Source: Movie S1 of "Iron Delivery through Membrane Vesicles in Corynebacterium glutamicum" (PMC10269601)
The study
C. glutamicum, a soil bacterium with an outer mycomembrane, releases nano-sized membrane vesicles (MVs). The authors purify these MVs and test whether they bind iron, and how they relate to bacterial growth and to recipient cells.

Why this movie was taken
It accompanies a fluorescent dye-based assay of MVs mixed with cells. MVs from wild-type C. glutamicum were stained with the membrane dye FM1-43 FX, fixed with glutaraldehyde, washed, and mixed with C. glutamicum ΔhtaB cells (lacking the membrane protein HtaB). In the assay's methods, about 1,000 MVs per cell were incubated for 1 h at 30°C; the cell fraction was then collected by centrifugation and imaged. Grey signal is FM1-43 FX fluorescence; no separate cell stain is described. Single panel, confocal microscope (Olympus SpinSR10, 100x lens). The clock is in minutes:seconds and runs from 00:00 to 00:14 over 229 frames (about 0.06 s per frame if evenly spaced). The scale bar length is not stated.

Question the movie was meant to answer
Where is the dye signal, and how do the MVs behave relative to the cells over time?

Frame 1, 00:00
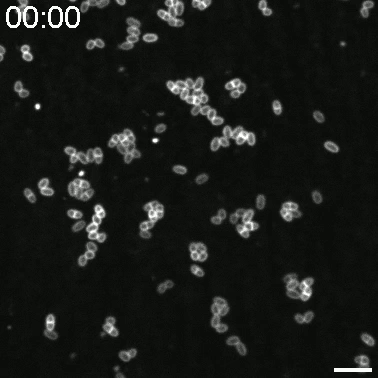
The recipients are ΔhtaB *Corynebacterium glutamicum*: short rods with a plasma membrane, a peptidoglycan–arabinogalactan wall and an outer mycomembrane of mycolic acids. They lack HtaB, a membrane-anchored heme-binding protein whose counterpart in *C. diphtheriae* lies buried in the envelope rather than exposed (PMC12494546). The experiment asks whether wild-type vesicles still associate with these cells. FM1-43 FX fluoresces strongly only once inserted in lipid, and it was given to the vesicles, so dye on a cell reports vesicle attachment, fusion or lipid exchange, or free dye carried over.

That transfer has already happened before the first frame, probably during the 1 h incubation. Every visible cell carries a fairly continuous labelled envelope around a dimmer interior, so the dye sits mainly in surface membranes. Cells without dye would be invisible, so the labelled fraction is unknown. Interiors still give about two-thirds of the rim signal, which envelope above and below the focal plane could supply. Smooth rims suggest dye spread through the envelope, or many unresolved vesicles, rather than a few docked particles. Some cells show a bright crossband, probably a division septum, and angled pairs fit the snapping division of this genus. Contacts within clusters are brighter, as expected where two envelopes overlap.

A few intense spots lie off the cells, probably vesicle clumps, since single vesicles would be smaller and dimmer; fainter specks may be vesicles or debris. Whether any of them move or bind, one frame cannot tell.

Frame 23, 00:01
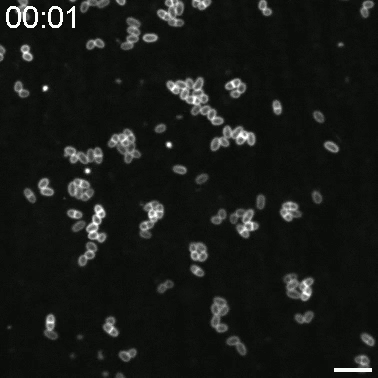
The unbound particles are diffusing freely among cells that stay put, probably stuck to the glass. The three brightest wander in different directions, and the farthest goes nearly one and a half cell lengths in about a second and a half with changes of direction on the way, so this looks like Brownian motion rather than flow or swimming (*C. glutamicum* has no flagella). If the cells are about 2 µm long, motion on that scale suits particles of several hundred nanometres. Single vesicles of mycolic-acid bacteria are mostly 80–200 nm across (PMC7835258), so these are probably clumps.

Two of them meet cells: one comes up against a solitary rod and another reaches the edge of a chain, and both leave within a fraction of a second. Contact alone is therefore not enough for capture, at least for these clumps. A fainter speck ends up beside the end cell of that chain, too briefly to call binding. A few other specks stay fixed, probably adsorbed to the glass.

The labelled envelopes do not visibly change, as expected if most dye transfer preceded imaging.

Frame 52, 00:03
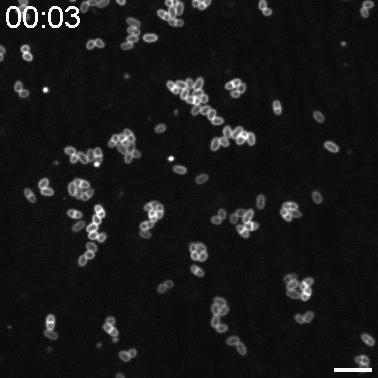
One unbound clump now makes longer contact with a cell than the earlier brushes. The clump below the chain touches its lower edge for about 0.4 s and drifts off, then returns to the tip of the rightmost cells. There it stays about half a second with little displacement, breaks away for about a tenth of a second and comes back. Its spread during that half second is well below that of the other free clumps, so weak adhesion to the mycomembrane is plausible, perhaps through hydrophobic contacts. Repeated chance contact, or drag close to the surface, could also explain it.

The clump that had brushed the solitary rod has meanwhile diffused well away from it, toward a second lone rod, ending within about half a cell length of that rod without touching it.

The lingering clump stays compact and bright and the cell's envelope does not visibly brighten, so there is no sign of fusion or lipid spreading yet. Glutaraldehyde should also hinder both, by crosslinking vesicle proteins and fixing much of the amine-bearing dye to them.

The fainter speck at the chain's opposite end has wandered off, so that contact did not last. The cells and their labelled envelopes are unchanged.

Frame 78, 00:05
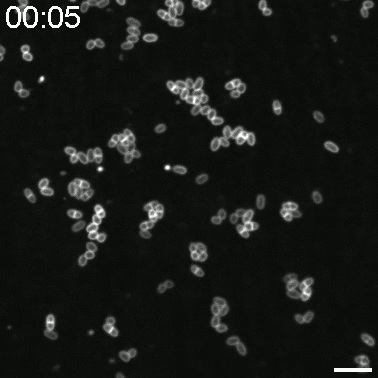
The clump that had lingered at the chain was not captured. It slips off the cell tip, returns, stays against or close to the edge for about a second, then drifts clear, leaving no visible dye patch. It has now touched this chain on and off for about 3 s. Any bond was weak enough for thermal motion to break, and the repeated collisions expected of a particle diffusing beside a surface explain the episode equally well.

Meanwhile another bright clump diffuses around to the pole of the second lone rod and is beside it for the last few tenths of a second. This is too brief to call binding, and the rod's envelope has not brightened.

Fainter particles behave the same way near two small groups lower in the field. One stays by a group's tip for about half a second and moves off, and another hovers at the end of a neighbouring pair for roughly 0.7 s, then leaves.

Some bright clumps briefly look elongated, which fits irregular aggregates tumbling, though movement during exposure could stretch them too. These encounters do not add detectable dye to the envelopes on this timescale.

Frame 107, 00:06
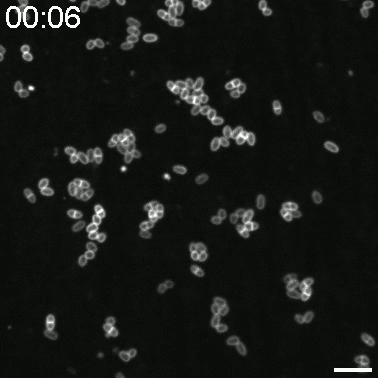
The clumps keep moving from cell to cell without being captured, as expected if diffusion drives the encounters and adhesion is weak or absent. The clump at the lone rod's pole is clear of it within about a third of a second, comes back for a momentary touch, and leaves again, so neither approach was binding. The clump that left the chain diffuses to the neighbouring cluster and hovers at the edge of its lowest cell for about 0.8 s, moving little, before dropping away with no visible dye patch. This second dwell, on another cell, resembles the one at the chain and again ends in release. The third clump wanders up to the pair of cells near it and jitters close beside them, with two momentary touches but no clear attachment.

Fainter specks behave similarly: one repeatedly approaches the chain's far end and leaves, and another near the large group wanders off, and it or a similar speck is back by the end.

The envelopes do not visibly change. Fixed, crosslinked clumps may expose little that can stick, or the two surfaces may repel each other: in *Buttiauxella*, vesicle–cell association tracks a calculated energy barrier that includes charge repulsion (PMC5383704). The missing HtaB could also matter; without HtaB-positive cells, this movie cannot distinguish these. Single vesicles, too dim to follow here, could still behave differently.

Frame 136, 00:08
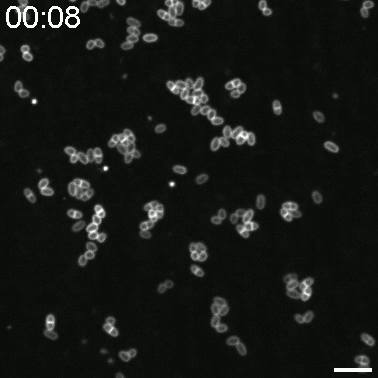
None of the unbound clumps is retained by a cell in this interval, and the one close encounter again ends in release. The clump below the cluster returns to the edge of its lowest cell, stays in or near contact for a few tenths of a second, then moves off and ends in the gap short of the neighbouring chain. A diffusing particle beside a surface tends to meet it several times before escaping, so these returns need no bond. The clump that jittered beside the pair stays in its vicinity but ends about half a cell length clear, so it was not attached. The lone rod's clump nears it again without staying. A fainter speck visits the chain's far end and leaves.

Their differing directions still argue against flow, and the envelopes do not brighten. The free particles may be a biased sample: vesicles that bound during the hour would already be part of the labelled envelopes, leaving particles that adhere poorly or have detached.

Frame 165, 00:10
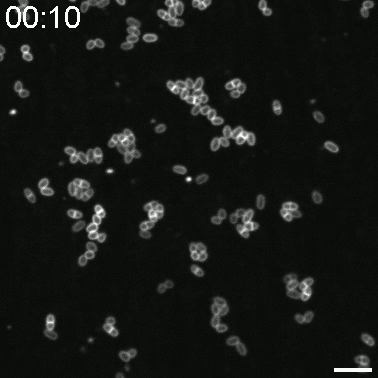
The suspended particles continue to diffuse without capture, and none of the three bright clumps makes clear contact with a cell now. The lone rod's clump wanders into the space between that rod and its neighbour, ending just short of the second rod's pole. The clump between the chain and the cluster jitters back and forth there with little net movement, while the one near the pair travels more than a cell length past it. Such unequal displacements are normal for random walks, so the slower clump need not be tethered.

A fainter speck stays within about a cell length of a solitary rod throughout, but its position relative to that cell keeps changing, so it is probably loitering by chance rather than bound. Another drifts up toward the chain's far end. The labelled envelopes remain unchanged, giving no sign of new dye delivery.

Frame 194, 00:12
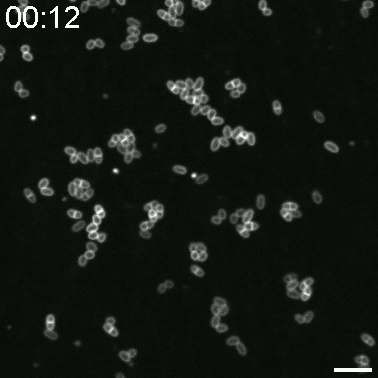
The suspended particles keep meeting cells by diffusion and keep leaving them. The lone rod's clump crosses the gap, rests at that rod's near pole for a few tenths of a second, comes away, and ends close against the neighbouring rod's pole. Visiting two ΔhtaB cells in under two seconds argues against firm attachment to the first. The latest approach is too recent to judge, and neither envelope has brightened.

The faint speck near the solitary rod briefly touches its side, then drifts about a cell length off toward the large cluster, which supports chance loitering over tethering. Another speck appears to reach a rod farther out, then moves well beyond it.

The clump between chain and cluster still jitters there without touching either, while the third moves back past the pair with no clear contact. Fixed vesicle clumps probably lack the strong surface bonds needed to resist thermal motion, though this says little about single vesicles.

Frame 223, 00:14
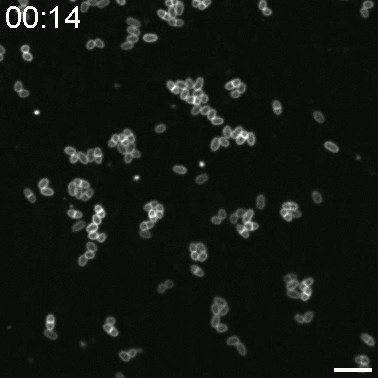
The bright clumps again escape the cells they meet, so contacts by diffusion are still not becoming captures. The clump that had come up to the second rod's pole is off it almost at once, diffuses about a cell length out of the gap between the two rods, and later comes back to within about a third of a cell length of the second rod without staying. It leaves no dye patch. The clump that jittered between chain and cluster now travels more than a cell length into open space, confirming that it was not tethered. The third stays clear of the pair.

A faint speck, probably the earlier loiterer, skirts the solitary rod's edge for about half a second and moves on toward the largest group. Two others end close against cell pairs, too recently to judge.

The envelopes remain labelled and the interiors dimmer than the rims, with no sign of vesicle uptake. Dye transfer therefore probably occurred during the hour's incubation, whether by binding of vesicles too small to resolve, fusion, or carried-over dye. Fourteen seconds cannot separate these, or exclude slow or rare capture.

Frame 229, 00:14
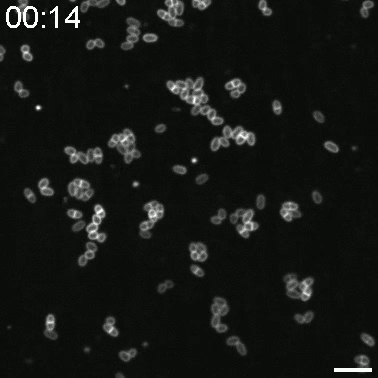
The two faint particles left close against cell pairs have now both come away, so those contacts were not captures either. One slides along the edge of its pair for a few tenths of a second before drifting up and off, and the other moves about a cell length from its pair. Faint particles, probably smaller than the clumps, thus also escape, so poor retention is not limited to the largest aggregates.

The three bright clumps keep jittering in open fluid and none touches a cell.

Over the whole movie, dye sits in two places: in the ΔhtaB cell envelopes, and in free particles that meet cells by diffusion and leave. Unbroken contacts of the bright clumps last about a second at most, though one clump kept returning to the same chain for about 3 s. The envelopes keep their pattern but fade smoothly by about 18%, probably through photobleaching, and no cell group gains signal. The label therefore probably dates from the incubation; a dye gain smaller than the fade could be missed. Whether it reflects bound vesicles, fused lipid or carried-over dye needs a no-vesicle dye control, and HtaB's role needs HtaB-positive cells.

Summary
All visible ΔhtaB *C. glutamicum* cells carry FM1-43 FX in their envelopes from 00:00. This dye fluoresces strongly in lipid, so membrane labelling was in place before imaging, probably since the 1 h incubation with stained vesicles. Cells stay fixed in place through 00:14, and their rims keep their pattern while fading smoothly by about 18%, probably through photobleaching.

Free particles, probably vesicle clumps plus fainter, smaller material, diffuse in the surrounding fluid. The three bright clumps spread as random walks, typically about 0.7 of a cell length in a second, and their unrelated directions argue against flow. One touches a chain on and off from about 00:01 to 00:04, for about a second at the longest, and is clear by 00:05. It then hovers at the neighbouring cluster (about 00:05–00:07) and ends in open fluid. Another brushes a solitary rod at the start, visits a second rod at about 00:05 and again at 00:11, then reaches that rod's neighbour at 00:12, and is away from all by 00:14. The third nears a pair at about 00:05–00:06 and drifts off. Fainter particles visit cells and leave too.

Diffusion thus supplies repeated contacts. A non-sticking particle of this mobility among these cells should usually have a longest contact near half a second, with about one in ten exceeding 0.9 s, so these dwells need no bond. Adhesion is too weak, or too slow to form, to hold these particles. Glutaraldehyde crosslinking may contribute. No contact visibly brightens an envelope.

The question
The movie answers partly. Dye location is clear at this resolution: it lies in the envelopes of all visible cells and in free particles, with no distinct labelled bodies in the cytoplasm (00:00 and 00:14 show the same pattern). Without a separate cell stain, unlabelled cells would not be seen. The behaviour of free particles is also clear: they diffuse, touch cells and leave, as shown by the clump on the chain at 00:03 but away at 00:08, and the clump at a rod's pole at 00:12 but gone at 00:14.

How dye reached the cells is not answered. Bound vesicles, fusion, lipid exchange and carried-over dye would look alike, single vesicles are not resolved, and slow or rare capture could be missed. HtaB's role needs HtaB-positive cells.

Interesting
1. Some cells show labelled crossbands. If these are unfinished septa, dye has reached plasma membrane that externally docked vesicles could not touch, favouring dye or lipid transfer. Moderately unsure, because touching poles of separated daughters look similar. Test with a cell-wall label, super-resolution imaging, a no-vesicle dye control and vesicles carrying a covalent protein tag.

2. Envelope brightness differs between cells; one of two neighbouring lone rods has a rim about 40% dimmer than the other. This could reflect mycomembrane composition, growth state or vesicle load. The difference is visible, but its cause is uncertain, and focal depth could contribute. Test with z-stacks, measuring total signal against cell age and a mycomembrane probe.

3. The bright clumps stay near the imaged plane for 14 s despite moving freely sideways. Equal freedom in depth would typically carry them about two cell lengths up or down in that time, so they are probably settled or confined near the glass, where contacts with immobilised cells would be more frequent than in suspension. The confinement is inferred, not seen. Test with fast 3D tracking in deeper chambers, comparing contact durations for unfixed vesicles and inert beads of similar size.

